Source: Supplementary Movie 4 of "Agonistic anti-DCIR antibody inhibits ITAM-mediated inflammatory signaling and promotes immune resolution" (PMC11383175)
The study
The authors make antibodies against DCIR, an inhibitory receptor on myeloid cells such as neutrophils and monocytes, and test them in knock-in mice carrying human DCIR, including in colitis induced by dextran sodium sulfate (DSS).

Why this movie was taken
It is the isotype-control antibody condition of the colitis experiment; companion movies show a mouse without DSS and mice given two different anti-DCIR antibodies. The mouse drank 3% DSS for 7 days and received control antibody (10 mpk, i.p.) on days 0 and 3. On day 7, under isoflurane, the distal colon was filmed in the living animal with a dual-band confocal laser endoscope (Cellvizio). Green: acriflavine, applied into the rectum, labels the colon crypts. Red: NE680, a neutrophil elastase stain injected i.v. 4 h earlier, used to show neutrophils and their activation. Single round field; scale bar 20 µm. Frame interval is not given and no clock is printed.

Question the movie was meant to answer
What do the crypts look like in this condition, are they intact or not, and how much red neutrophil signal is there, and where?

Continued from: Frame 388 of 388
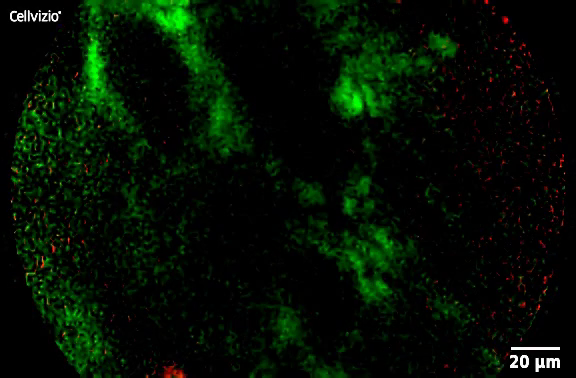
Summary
The colon's epithelial sheet normally folds into ring-shaped crypts that keep bacteria out. DSS damages this barrier, and bacterial entry draws in neutrophils that release elastase; the control antibody should leave DCIR's inhibitory signal untouched. At frame 1, acriflavine marked crowded cells along one edge but no complete crypt, and elastase formed a compact body about 20 µm across. By frames 66–72, sliding mucosa had exposed three elastase bodies, two in a zone almost without acriflavine. Smaller deposits appeared within cell-rich tissue at frames 111–142, where two nearly closed, crypt-like openings showed briefly, and around a partly bordered gap at frame 173. From frames 271 to 333, an elastase-positive body near single-neutrophil size travelled with stained bands. Broken stained tissue and one partly visible deposit remained at frame 388. Deposits moved with the tissue, so I saw no independent crawling or recruitment. Most changes in brightness were reversible or coincided with movement, so focus or position in the field explains them better than enzyme release, epithelial loss or repair.

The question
The crypts look disrupted. Frames 1, 72, 173, 301 and 388 show bands, clumps and open-sided gaps; the nearest to a crypt is the pair of openings around frames 114–124, whose lower margin stays faint. Under the same probe, the companion mouse without DSS shows about four clearly closed rings per frame, with openings of roughly 15 by 27 µm, even while its tissue slides. Movement alone is therefore a poor explanation for their near absence here, although focus, folds and uneven dye access still prevent a firm measure of damage. Elastase signal is strong but patchy, averaging just over two deposits per field and at most four, whereas the mouse without DSS shows mostly pinpoint specks. It lies in acriflavine-poor zones (frame 72), beside a damaged-looking margin (frame 173) and within stained tissue (frame 301). Many deposits exceed one neutrophil, so cells cannot be counted, and signal strength cannot separate cell number from activation. In the companions, 9D9 shows some closed crypts and few deposits, while 3F7 shows many deposits and no clear rings. That fits a benefit from the agonist, but these are single movies and brightness may be scaled differently; DCIR's contribution needs quantification across mice.

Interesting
First, three elastase bodies lay 48–50 µm apart (frames 72–95), within the 30–65 µm crypt spacing of the mouse without DSS, and the ovals are about the size of its crypt openings. They could be neutrophils collected in crypt lumens; in the 3F7 movie, elastase fills the centres of some rounded acriflavine-stained structures. Here no epithelial rim surrounded them. Confidence is low; cleared tissue stained for EpCAM, Ly6G and elastase would test this.

Second, an acriflavine-stained, mottled oval carried elastase at both ends (frame 301). It could be damaged cells flanked by neutrophils, or a neutrophil cluster with exposed DNA. The arrangement is clear there, but its meaning is uncertain and its foci varied with depth. Z-stacks with Ly6G, EpCAM and citrullinated histone H3, plus single-dye controls, would distinguish these.

Third, elastase-positive bodies showed no crawling. Neutrophils in DSS-injured lamina propria were largely immotile in other intravital work (PMC9802210), so settled cells are plausible. NE680 is a substrate (PMC5168502), so the signal may also mark released enzyme or cells that took up its product. But the test is weak: at the 9–50 frames per second usual for this probe (PMC5803490), the whole movie would last under a minute, too short to judge slow crawling. Timed imaging of stabilised colon with neutrophil and vessel reporters, plus an elastase inhibitor, would test both.

